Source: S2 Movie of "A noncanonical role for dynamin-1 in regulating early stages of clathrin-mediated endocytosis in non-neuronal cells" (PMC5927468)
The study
The authors put fluorescent tags on the endogenous dynamin-1 and dynamin-2 genes in human lung cancer cell lines and use live imaging to compare how the two dynamin isoforms behave during clathrin-mediated endocytosis.

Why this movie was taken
It is part of the basic description of the tagged lines. The cells are H1299 non-small cell lung cancer cells, a heterozygous genome-edited clone with eGFP on one allele of dynamin-1 (splice form a); no drug treatment is mentioned for this movie. They also stably express SNAP-tagged clathrin light chain a (CLCa), labelled with a far-red 647 dye, as a marker of clathrin-coated pits. Imaging is by TIRF, which lights only a thin layer next to the coverslip (about 80 nm), at 37 °C. Two greyscale panels, one per channel: left, Dyn1a-GFP; right, SNAP647-CLCa. The printed clock runs from 0 to 420 s over 211 frames, so about 2 s per frame. No scale bar is visible.

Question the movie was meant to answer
Is endogenous dynamin-1 seen at clathrin-coated structures at the cell membrane, and if so, how strongly and when?

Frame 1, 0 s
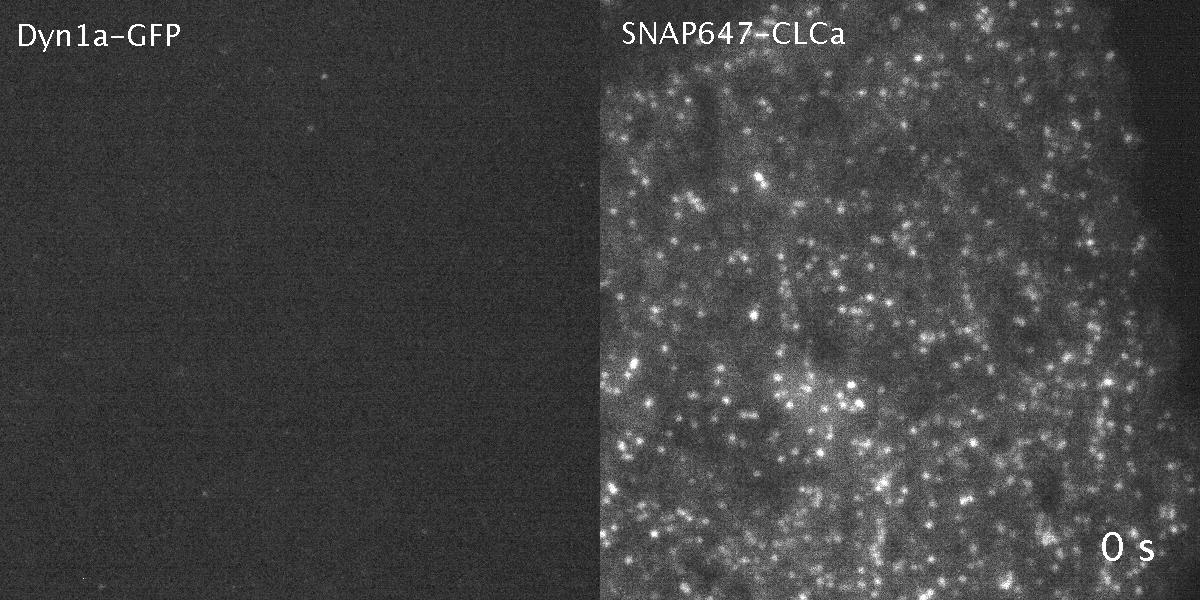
The adherent membrane of this H1299 cell carries hundreds of clathrin assemblies, the sites where it takes in receptors and their cargo. From other work, adaptors recruit clathrin triskelia (three heavy chains with their light chains) to the inner membrane face, the lattice curves into a pit over tens of seconds, and dynamin, a GTPase, assembles around the neck and helps cut the vesicle free. Dynamin-2 is the ubiquitous isoform. Dynamin-1 is best known from neurons, where dephosphorylation activates it for rapid vesicle recycling, so its role in a lung cancer cell is an open question.

SNAP647-CLCa marks discrete puncta right up to the cell margin, over a haze that is probably unassembled clathrin. Most puncta are probably single pits at different stages, while the brighter, irregular ones could be clustered pits, flat lattices or clathrin on endosomes close to the membrane.

Dyn1a-GFP, by contrast, is barely above background, with only a few faint spots, so most clathrin structures hold no detectable tagged dynamin-1 at this instant. Low expression, a mostly cytosolic pool or brief recruitment could each explain this, and untagged dynamin-1 from the other allele would be invisible. Later frames can show whether Dyn1a arrives in bursts, and when in a pit's life.

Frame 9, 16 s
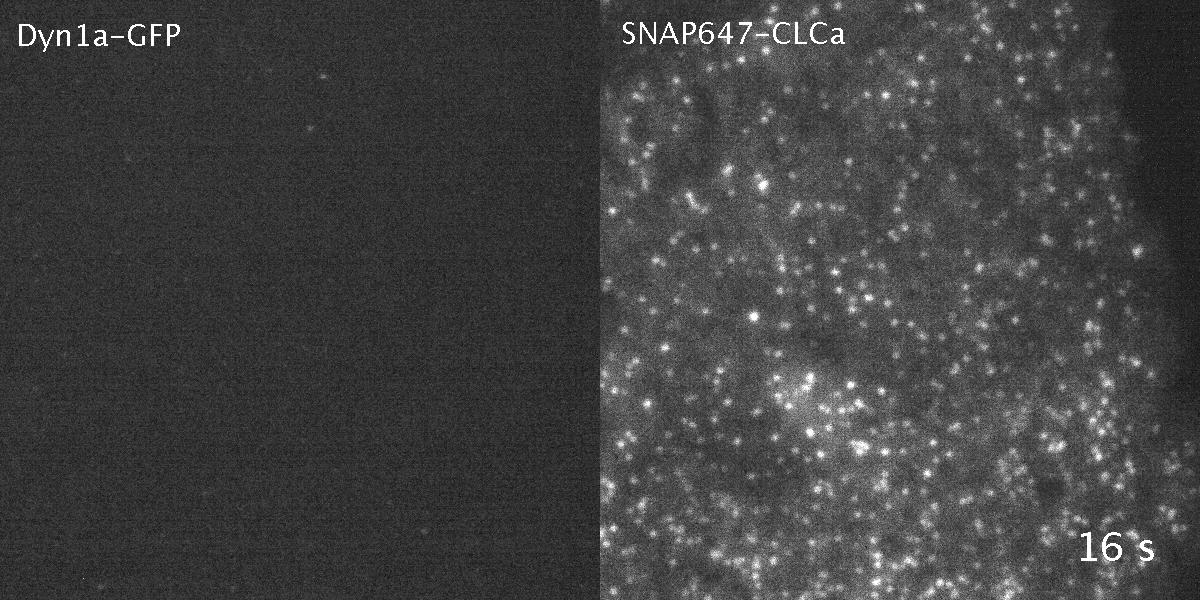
The cell keeps remodelling its clathrin population while very little tagged dynamin-1 joins it. Some CLCa assemblies hold their place for the full 16 s, including an isolated bright punctum and a short rod-like group, as expected for pits still growing or for longer-lived lattices. Others shift, dim or appear within seconds. One irregular cluster in the lower half of the cell brightens by 6 s and has largely faded by 14-16 s. That is fast for a whole pit cycle, so clathrin-bearing endosomes moving through the thin TIRF layer probably contribute; loss of a punctum alone does not prove scission.

Dyn1a-GFP shows no wave of recruitment matching this turnover. Two faint spots in the upper part of the cell and at least two low in it persist almost in place from 0 s, which argues against these being brief scission bursts. They may be stably bound dynamin, though fixed camera or coverslip spots remain possible. Most recruitment, if it occurs, is below detection.

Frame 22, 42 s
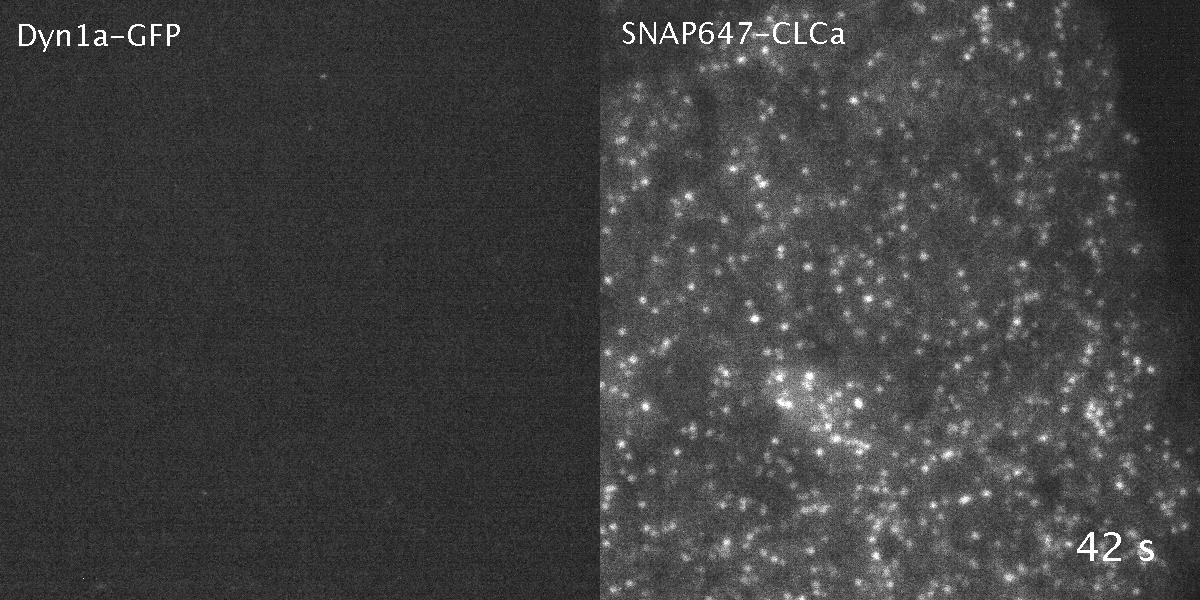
The cell is replacing many of its clathrin assemblies within half a minute while keeping others, so its coated structures have very different lifetimes. The isolated bright CLCa punctum noted earlier is still in place at 42 s. The short rod-like group is gone after about 24 s, so it was not a long-lived lattice over this interval. A cluster at the left edge of the imaged area brightens at 24-28 s and is largely gone by 34 s, a speed that again suggests clathrin-bearing endosomes passing through the TIRF layer. The hazy patch in the lower half persists while puncta within it change, probably because clathrin-rich internal membranes lie close to the coverslip there.

Dyn1a-GFP stays close to background despite this turnover. Of the low spots present from the start, the one nearer the margin holds steady to about 30 s and then falls to roughly half. Loss of a few bound molecules or bleaching explains that better than a scission burst. The other low spot and the two upper ones persist, the lower of the upper pair fainter, so they still do not look like bursts.

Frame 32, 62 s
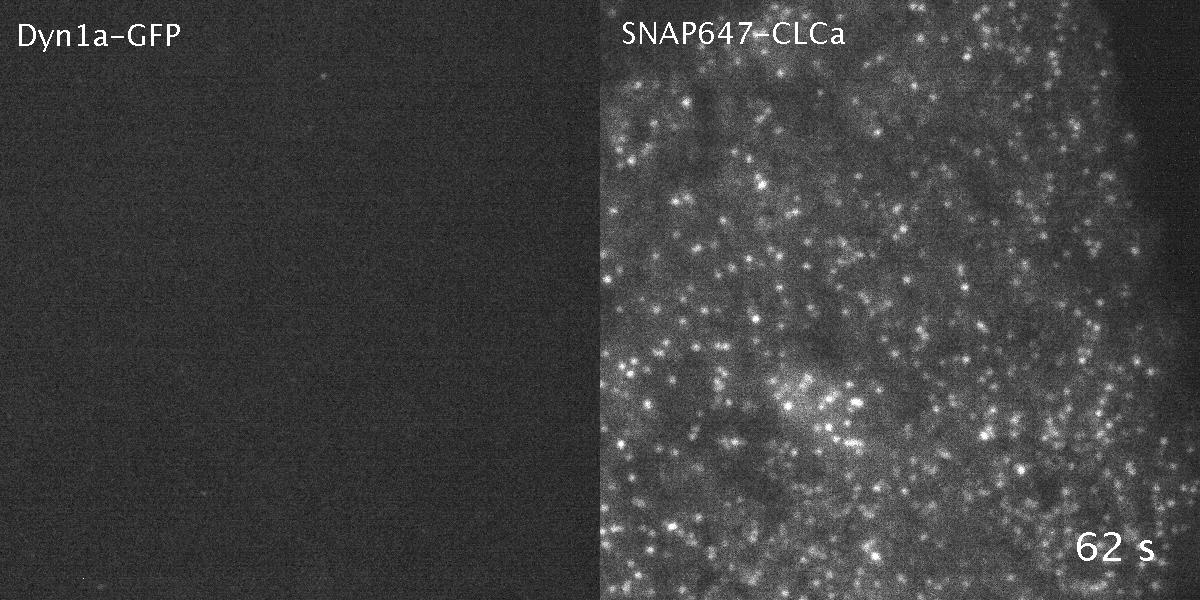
The cell continues to turn over its coats at very different rates, and tagged dynamin-1 takes no visible part. Beyond the hazy patch, one CLCa assembly flares into an irregular bright group at about 48 s, dims by 52 s and is hard to find at 62 s. Such a brief flare probably reflects several clathrin carriers or an endosome meeting at the membrane, since a single pit usually grows more gradually. Nearer the cell margin, a different punctum is already present at 42 s and stands out more strongly by 56-62 s, as expected if a pit is adding triskelia. The isolated bright punctum has now lasted a full minute. In Swiss 3T3 cells ordinary pits live about 62 s and plaques several minutes (PMC2731173), so it could still be either.

Dyn1a-GFP shows no burst as the flaring assembly disappears. The uppermost spot remains stationary, without a clear CLCa partner at the matching site, which weakens the case that it is dynamin working on a pit.

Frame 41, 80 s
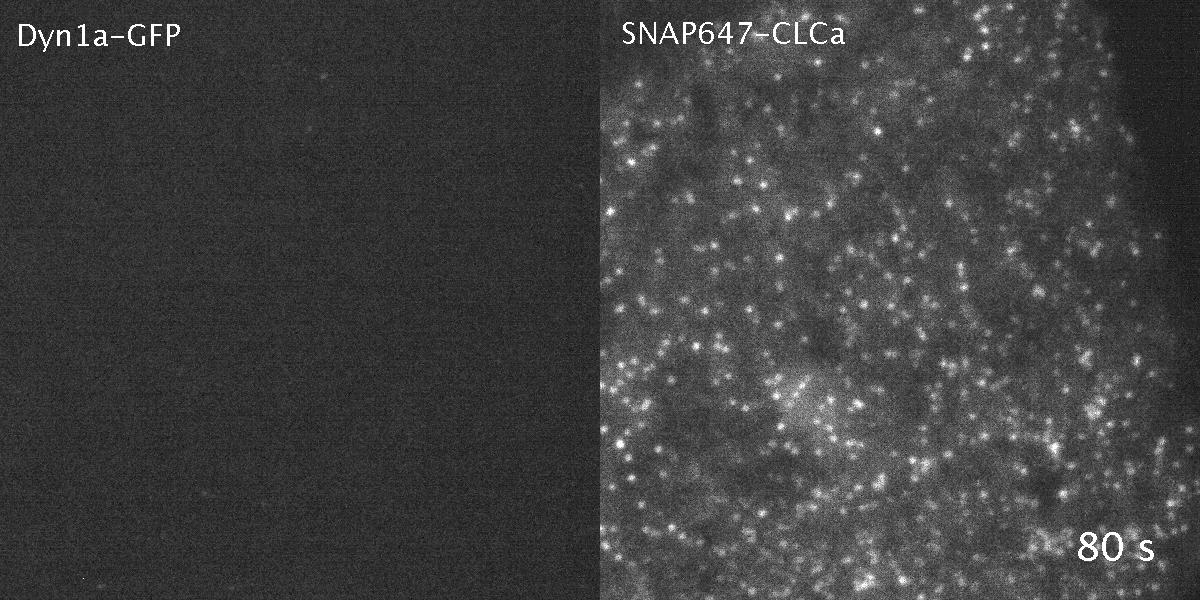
The cell completes the life of two coated structures while another assembles, and none of these steps brings visible dynamin-1. The isolated bright CLCa punctum, present since 0 s, weakens from about 68 s and is lost by 78 s. A stationary coat that lasts more than a minute and then goes within seconds fits a pit that matures slowly, pinches off and is uncoated, though a coat falling apart would look the same. The growing punctum toward the margin stays bright to 74 s, nearly vanishes at 76-78 s and returns at 80 s. So quick a return suggests a structure moving in and out of the TIRF layer, or a second coat at the site, more than a single scission. A new punctum stands out close by from about 72 s and holds to 80 s, and an irregular group gathers just above them. Several bright assemblies beside the hazy patch dim while the haze remains.

Dyn1a-GFP shows no detectable burst at either fading site. If dynamin drove scission, untagged dynamin-2 or dynamin-1 could have done the work, or too few tagged molecules arrived to see. The uppermost faint spot stays fixed, still unlike a scission burst.

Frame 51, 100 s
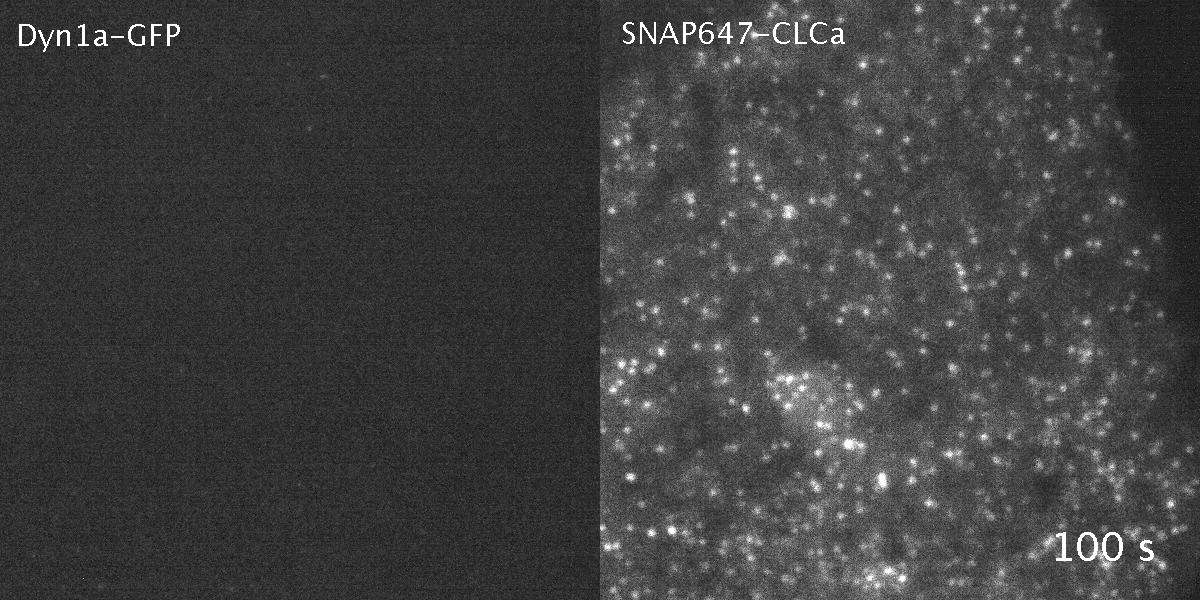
The cell concentrates clathrin at a few sites beside and below the hazy patch, again without visible dynamin-1. A CLCa assembly just below the patch, already present at 80 s, brightens from 84 s, is elongated at 90-96 s and is compact and very bright at 100 s. It probably reflects neighbouring pits or a clathrin-bearing endosome drawn together, or ongoing coat growth. Several puncta at the patch's lower edge flare around 94-96 s, then mostly fade by 100 s, leaving one bright assembly. That favours internal clathrin carriers passing through the thin TIRF layer over synchronized pit maturation.

Meanwhile, a short chain of puncta nearer the cell centre persists for all 20 s, as longer-lived coats would, while a bright isolated punctum higher in the cell is lost after about 86 s.

Dyn1a-GFP shows no detectable burst at either the brightening or the fading sites. Its two faint upper spots remain fixed, which further suggests they do not report scission.

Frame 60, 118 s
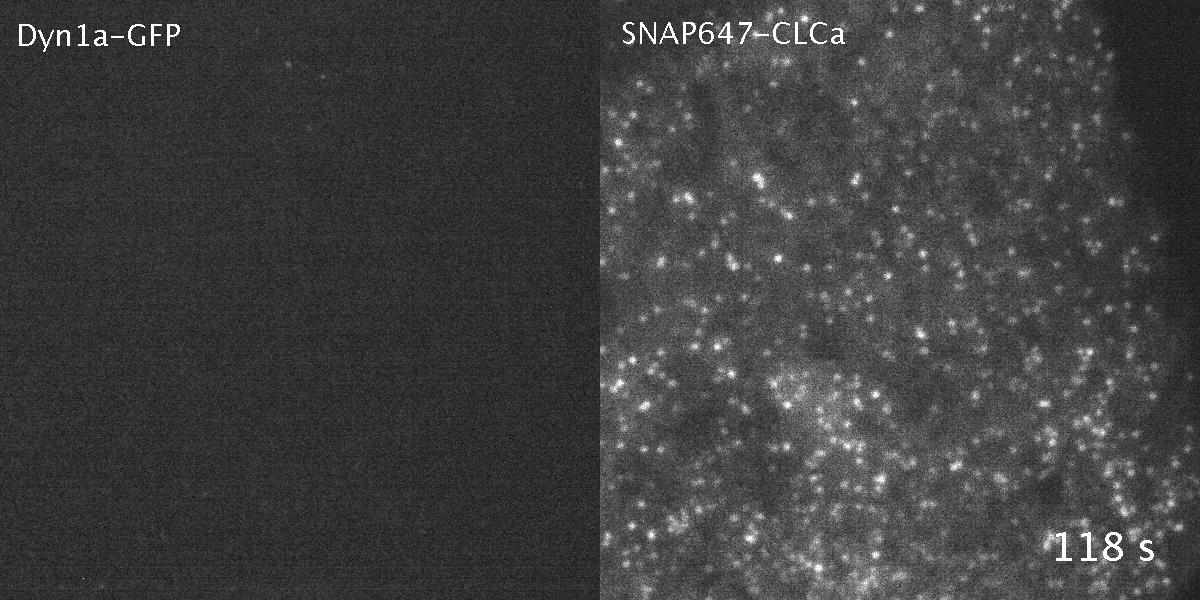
The cell dismantles or internalizes several of its brightest clathrin assemblies while others build up. The assembly at the patch's lower edge weakens gradually from about 106 s, leaving only a modest punctum by 118 s. The very bright one below it loosens into an irregular group by 116 s, then dims at 118 s; several neighbouring structures separating would explain this better than scission of a single pit. The chain of puncta near the cell centre has also faded, so its coats were not indefinitely stable. Above the patch, by contrast, a diffuse CLCa group becomes a compact bright punctum from about 106 s and holds to 118 s, as expected for a growing coat, though two close pits could look the same.

Dyn1a-GFP stays near background at all these sites. At 118 s a new spot appears near the uppermost fixed one, as bright as that spot and well above noise. It could be a small group of dynamin-1 molecules arriving, but only diffuse CLCa signal lies beside it, so it is not clearly on a coat.

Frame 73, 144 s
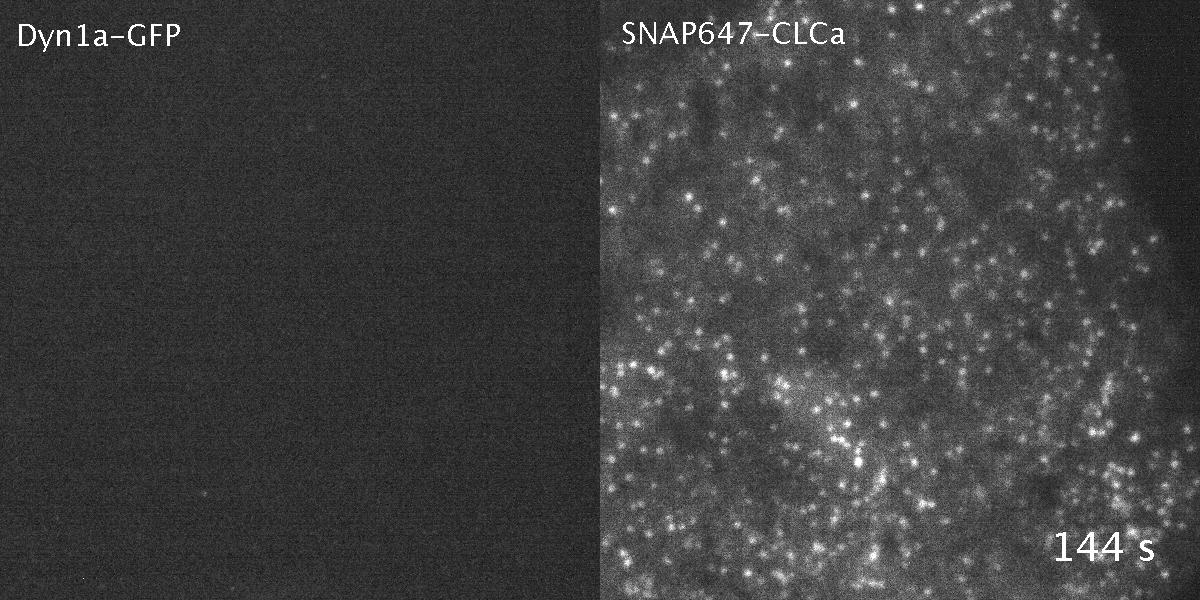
The cell keeps building and clearing clathrin coats beside the hazy patch, still without a matching Dyn1a burst. Along the patch's lower edge, a row of CLCa assemblies becomes prominent by about 132 s and persists to 144 s, when the brightest stands at its lower end. Several pits growing side by side would explain this, though stable lattices or clathrin on internal membranes held near the coverslip remain possible. The group just below, which had dimmed by 118 s, does not disappear but persists as an irregular cluster, supporting several neighbouring structures rather than one pit. In contrast, an arc of clathrin toward the cell centre stands out at 122 s and has lost its form by 126 s, too fast for coordinated pit maturation and probably passing endosomal carriers.

The bright Dyn1a-GFP spot of 118 s has dropped close to background by 120 s. An irregular CLCa structure flares at the same place at 120-122 s, shifts and is lost by 130 s. This could be dynamin-1 on a passing clathrin carrier, but one such match could also be chance. The low spot present since 0 s is bright at 144 s without a CLCa partner, and is not evidence of scission.

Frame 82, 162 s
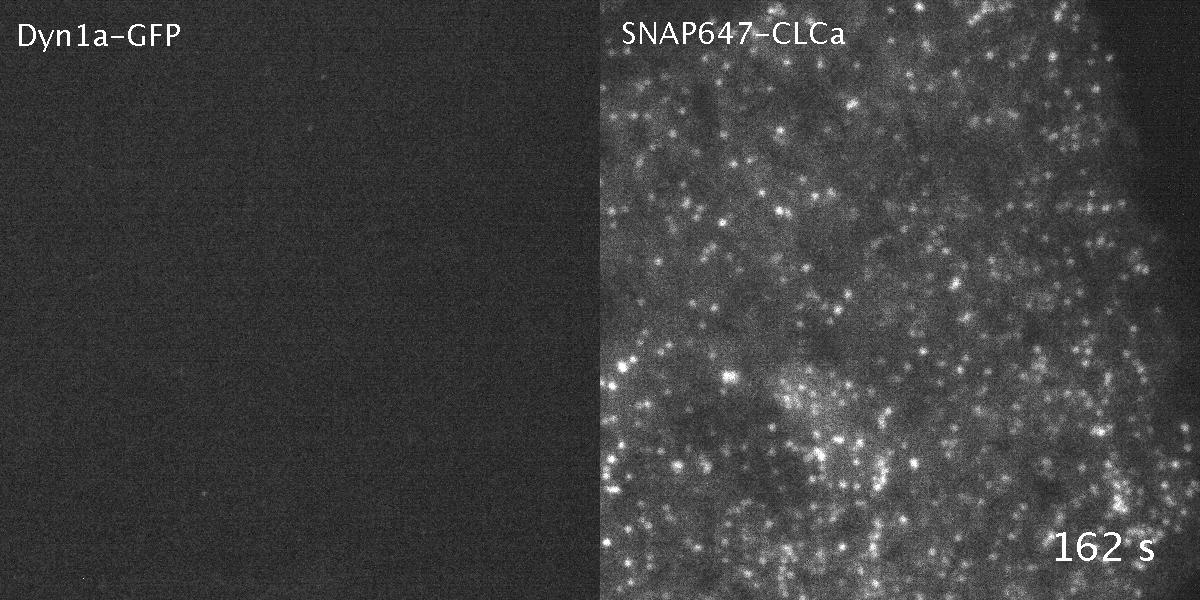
The cell is reorganizing clathrin around the hazy patch, while a stationary coat gains and then sheds clathrin without a visible dynamin-1 burst. The row along the patch's lower edge merges into an elongated streak by 150 s, then loosens into a scattered arc by 160-162 s. That shifting favours mobile carriers or neighbouring structures over fixed lattices. To the left of the patch, loosely grouped puncta give way to a compact, bright assembly by 160-162 s, probably pits or carriers drawn together, or a growing coat. Between the patch and the margin, a stationary punctum present from 148 s peaks near 156-160 s and loses about a third of its signal at 162 s without vanishing. Partial coat loss, inward movement or departure of one of two close pits fits better than a completed scission. Its neighbour just beside it remains bright.

The low Dyn1a-GFP spot stays in place throughout, as it has since 0 s, so it is not brief recruitment. A very faint signal near the upper end of the patch is clearest at 156 s but was there at similar average strength earlier, so it is not new recruitment.

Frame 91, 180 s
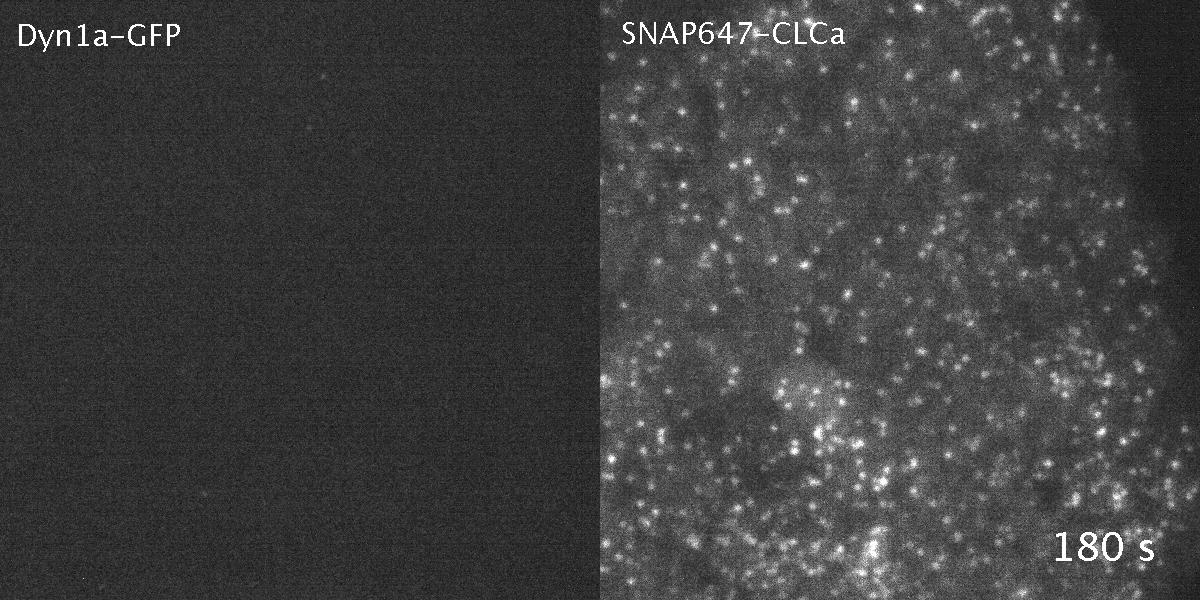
The cell is clearing coats by both fast and slower routes, and neither brings visible dynamin-1. The compact CLCa assembly left of the patch is already much weaker at 164 s and is lost by 168 s. My earlier suggestion of a growing coat there now looks unlikely, and mobile carriers passing through the TIRF layer explain it better. Between the patch and the margin, one stationary bright punctum fades over several seconds and is gone by 172 s, as scission and uncoating could produce. Another dims by 180 s but holds its position.

Above the patch, neighbouring puncta give way to a thin line of clathrin at 174 s, reduced by 180 s to mainly one punctum. Such rapid reshaping suits a tubular endosome or carriers moving along a shared track, probably a microtubule, although no track is labelled.

Dyn1a-GFP shows no burst at any of these sites. Its two upper spots and the low one remain fixed, all three detectable since 0 s. In other cells a dynamin burst builds over about 20 s before scission (PMC6773865), so these spots last far too long.

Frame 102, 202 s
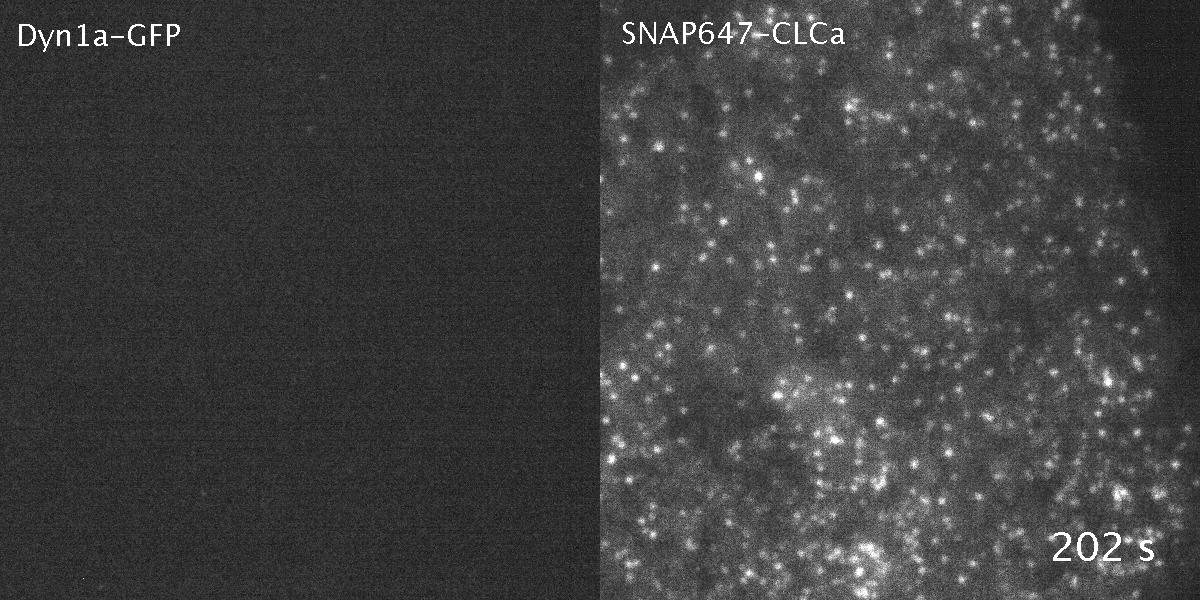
The cell holds some coats steady while it reorganizes other clathrin within seconds, and tagged dynamin-1 visibly joins neither. Just to the margin side of the hazy patch's lower edge, one CLCa punctum keeps its position and nearly constant brightness throughout, as it has since about 144 s. A coat that stays at one place and level for almost a minute suggests a mature pit waiting for scission or a small stable lattice, not one being lost. Nearer the margin, another punctum stands out at 188 s, weakens by 198 s and is no longer distinct at 202 s, so it could be a short-lived pit or a passing carrier.

The bright group at the bottom of the imaged area compacts by 188 s, then spreads into several puncta by 202 s, which favours clustered mobile carriers or neighbouring structures over one large coat.

Dyn1a-GFP shows no burst at these sites. The low spot has persisted since 0 s while clathrin comes and goes around it, making a non-endocytic signal or fixed background spot more likely.

